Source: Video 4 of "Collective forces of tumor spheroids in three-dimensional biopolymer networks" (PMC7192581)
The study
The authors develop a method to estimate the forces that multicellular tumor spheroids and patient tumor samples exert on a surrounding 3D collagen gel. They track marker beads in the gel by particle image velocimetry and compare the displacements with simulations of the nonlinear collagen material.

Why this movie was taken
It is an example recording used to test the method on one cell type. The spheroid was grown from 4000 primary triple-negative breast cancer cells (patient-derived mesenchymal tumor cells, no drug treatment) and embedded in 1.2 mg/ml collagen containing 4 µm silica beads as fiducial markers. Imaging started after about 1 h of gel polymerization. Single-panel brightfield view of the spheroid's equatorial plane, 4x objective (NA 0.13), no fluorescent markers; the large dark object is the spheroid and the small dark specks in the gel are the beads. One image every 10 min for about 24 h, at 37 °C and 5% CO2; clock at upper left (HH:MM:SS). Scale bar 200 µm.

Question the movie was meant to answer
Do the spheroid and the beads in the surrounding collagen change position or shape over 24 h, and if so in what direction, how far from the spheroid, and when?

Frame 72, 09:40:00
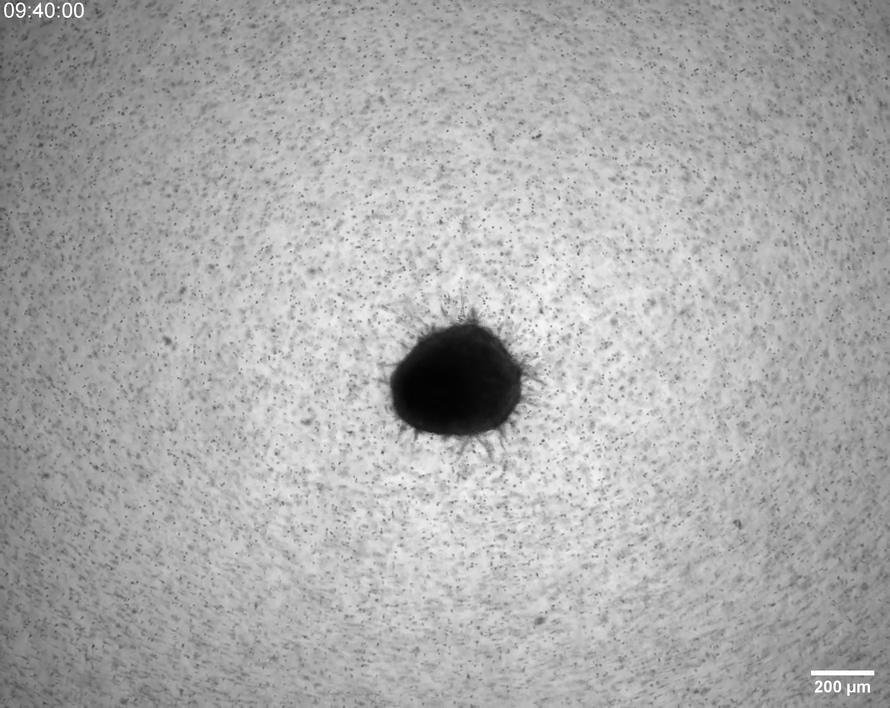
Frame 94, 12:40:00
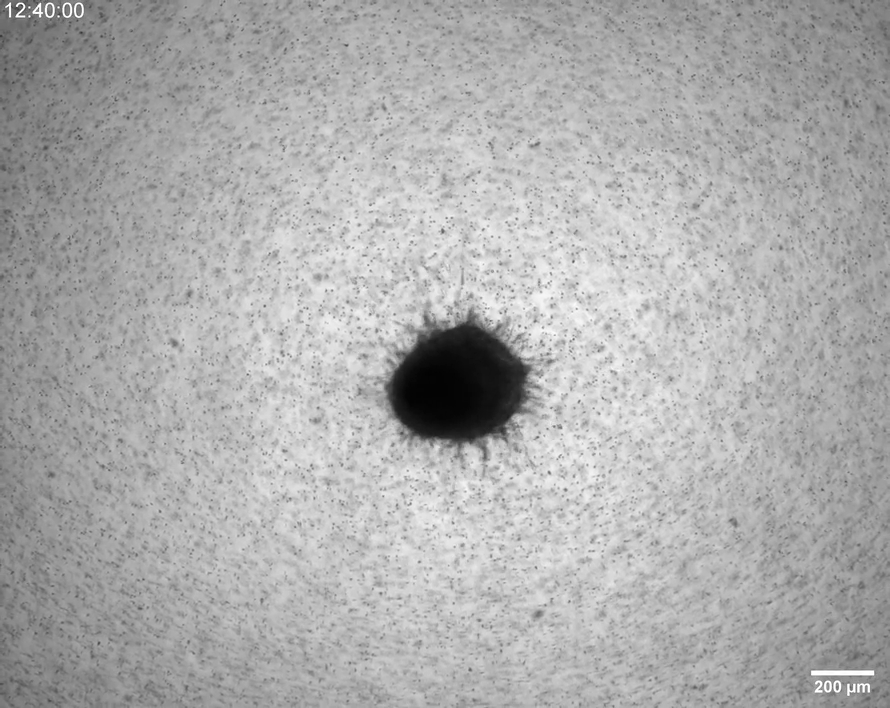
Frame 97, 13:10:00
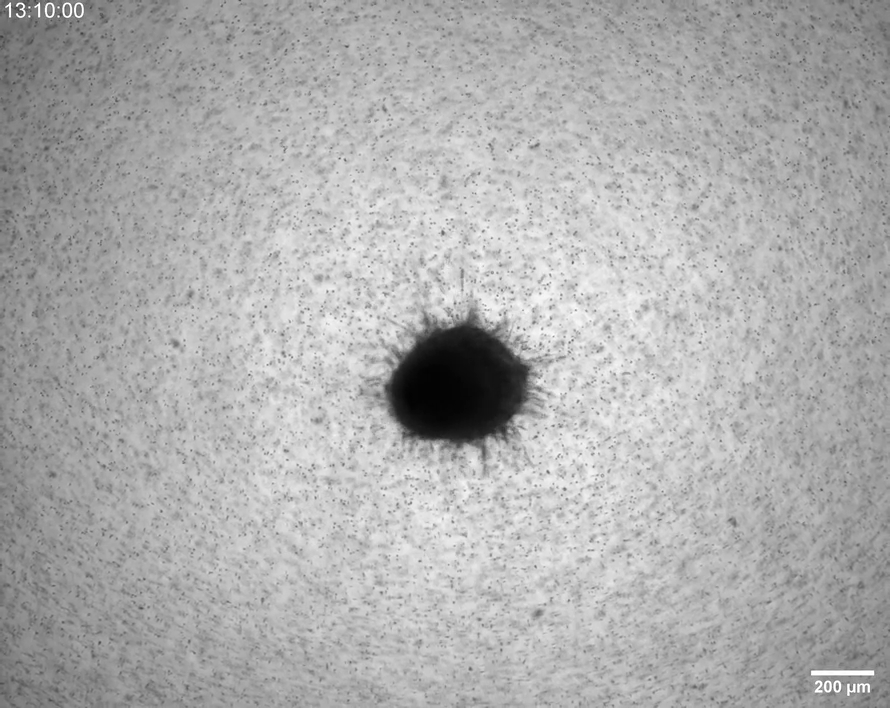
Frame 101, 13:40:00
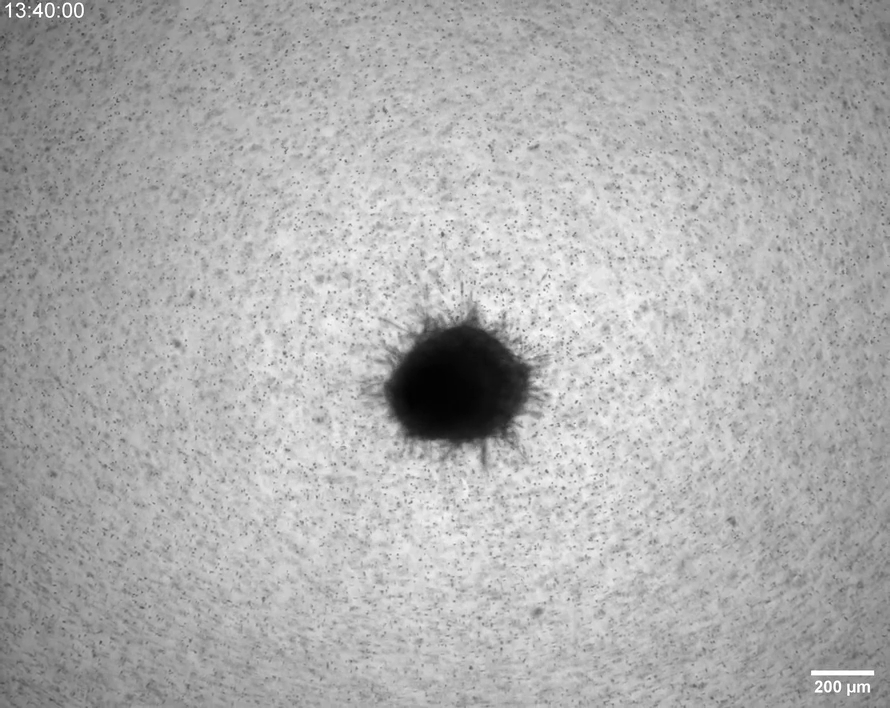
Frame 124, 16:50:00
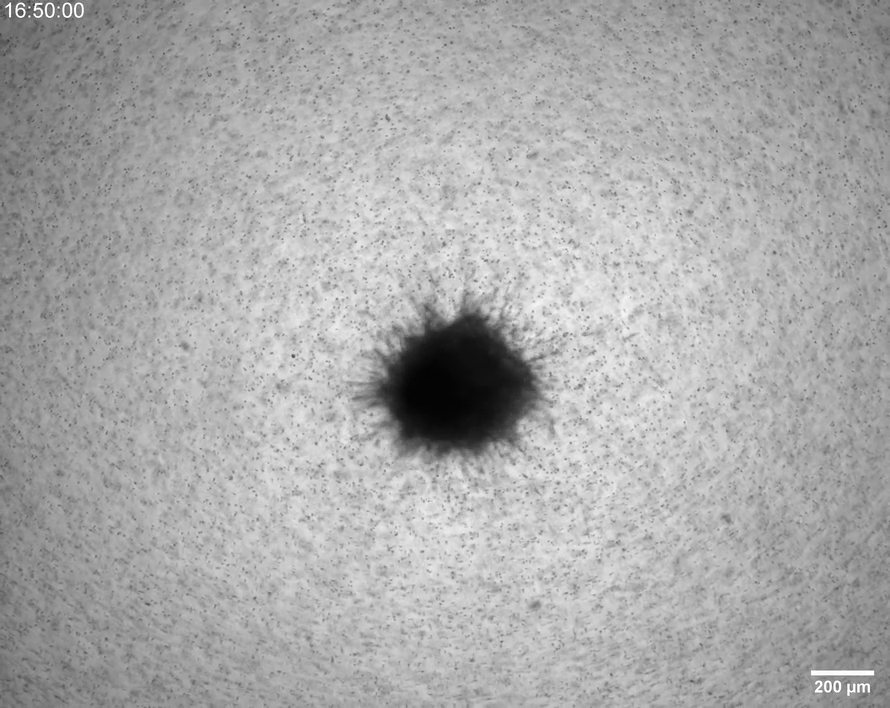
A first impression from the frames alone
Gel contraction speeds up again hours after the opening pull, as cells break out. Seen: far beads move fastest in the first hour (about 10 µm/h), settle to about 5-6 µm/h, rise to nearly 8 µm/h between about 10:00 and 16:50, then slow. Established: collagen stiffens under stretch, so a constant pull should give steadily slowing motion. Inference: the second rise needs added force, more or longer lever arms from invading strands, or softening of the gel (proteolysis, fibre slip, breakage of weak crosslinks). It coincides with dense spikes and escaping cells, so invaders may add a second traction source rather than release tension. Coincidence in one spheroid does not show cause.

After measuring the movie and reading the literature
Tumor spheroid's pull on gel re-accelerates after lull
One breast-cancer spheroid pulls its collagen gel in quickly, eases off at 2-3 hours, speeds up again until about 12-16 hours and then fades; what drives the second rise is untested, and one glioblastoma spheroid shows a similar rise with little visible invasion.

The tests that would settle the cause (replicate spheroids, protease or myosin inhibitors, blocked invasion) cannot be run on these files. What follows is one triple-negative spheroid compared with one each of four other samples.

The movie shows a clump of patient-derived breast cancer cells reeling in the collagen around it. The first reader saw far beads slow, then speed up again. That is real. With duplicate frames removed and drift fitted out, beads 0.75-1 mm away move inward at 10 um/h in the first hour, 4.4 um/h at about 2.7 h, mostly 7-8 um/h between 11 and 17 h, and under 3 um/h by 23 h. In 8 of 8 directions the speed is higher at 10-16.8 h than at 2-4 h (means 7.4 and 4.7 um/h).

The timing differs from the first account. The rise begins near 3 h, when few cells have left the clump, and appears at every distance measured. The dark fringe of invading cells grows mainly after 8 h and keeps spreading after 17 h as bead speed halves, though late defocus inflates it. Fringe growth and speed rise together at 2-12 h (0.75), which favours the first reader; they oppose each other later (-0.70) and are unrelated overall (-0.13).

Second rises appear in 2 of 4 spheroid movies. The A172 glioblastoma spheroid halts, even relaxes slightly, then reaches about 7 um/h with its fringe nearly flat, though a few cells sit at its rim. U87 and Luminal B spheroids put out fringes but slow overall, with small bumps. In these single examples visible invasion is neither needed nor enough; it may still contribute in the breast cancer spheroid.

In the paper's elastic model, continued motion means growing force. My rebuild of that model puts pressure growth at 65 Pa/h at first, 25 in the lull and 50-61 at 11-17 h. The authors' five pressures imply a milder change, from about 22 to 29 Pa/h, and no late fall. Renewed force build-up is the likeliest reading, but gel creep or softening is not excluded.

The paper plots this cell type at five times and calls the increase monotonic; it reports the stop-and-resume in A172, and one U87 experiment in its supplement looks similar. Kopanska and colleagues already described collagen speed rising through invasion onset, then slowing. What remains new is modest: a milder lull and recovery in one triple-negative spheroid, and a comparison suggesting that this rhythm need not follow invasion.

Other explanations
(1) Invading strands as a second traction source (first reader): about 20-25% as main cause. For: fringe growth and speed rise together at 2-12 h (Spearman 0.75, p=0.013, 10 hourly bins, both trending, so weak); the fringe already creeps up from 0.0146 to 0.0160 mm2 at 2-3 h, and fine protrusions may escape the threshold. Against: the relation reverses at 12-23 h (-0.70, p=0.016) and is -0.13 (p=0.57) over 2-23 h; 1 of 1 A172 accelerates with a flat fringe; 2 of 2 other invading spheroids (U87, Luminal B) do not clearly re-accelerate. Caveats: a few small cells do sit at the A172 rim at 5:30 and 12:05, so its invasion is low, not zero; defocus inflates the late TNBC fringe; other cell types cannot exclude invasion as the cause here. (2) Gel softening by proteolysis, fibre slip or yielding: about 10%, untested; Luminal B in the same gel recipe shows no second rise but may differ in protease. (3) Late gel setting, warming or poroelastic equilibration: about 15% for part of the first-hour peak and hence the apparent lull; does not explain the later rise. (4) Drift, focus or magnification: <3% for the rise (8 of 8 sectors, drift fitted out, speed does not grow with radius); late inner-ring values may be affected. (5) Proliferation: would push outward; <5%.

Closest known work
Nearest opened: PMC4896628 (Kopanska 2016, passages): collagen contraction speed around CT26 spheroids (n=19) starts at once, accelerates to 12 h, rises more slowly to a peak at about 30-33 h, then slows; contraction precedes invasion by 9-12 h, and invasion mildly accelerates as contraction slows. Same: speed rising through invasion onset, then slowing as invasion gathers. Different: colon cells, a 100 um ring, no first-hour burst and lull described. PMC7192581 (source, opened): A172 resting period then resumed force; same lull and second rise, deeper, other cell type. PMC11069407 (passages opened): glioblastoma spheroids contract the far gel before migration, explained by surface tension, cell-ECM interaction and poroelasticity; no late second rise in the passages read. PMC4791242 (abstract only, not opened): large contractile forces before invasion in fibrosarcoma. PMC10585335, PMC7854660, PMC13639091: not opened. Left as new: a milder burst-lull-recovery in one TNBC spheroid, and a side-by-side comparison with invasion across four spheroids.

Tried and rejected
Frame-to-frame PIV sums agree with 1 h lag PIV in the outer rings; they diverge in the innermost ring after about 17 h, so that ring was not used late. Duplicate frames removed; drift and focus artefact rejected for the rise. Fringe as driver tested by correlation: positive early, negative late, none overall; hourly fringe growth is noisy (one bin of 0.0192 mm2 near 17 h). Pressure inversion depends on radius (432 Pa inner, 475 outer at 12 h; 807 and 915 at 21 h), my simulated displacements run above the paper's curves by an estimated 15-20%, and my pressures exceed the paper's (466 against 335 Pa at 12 h), so absolute values are not relied on. A first batch of PIV runs ended without output and was replaced by a faster version. Luminal B hourly values after 12 h jump because twitches are undersampled at 10 min; they could hide a small second phase. A172 was sampled about every 20 min.

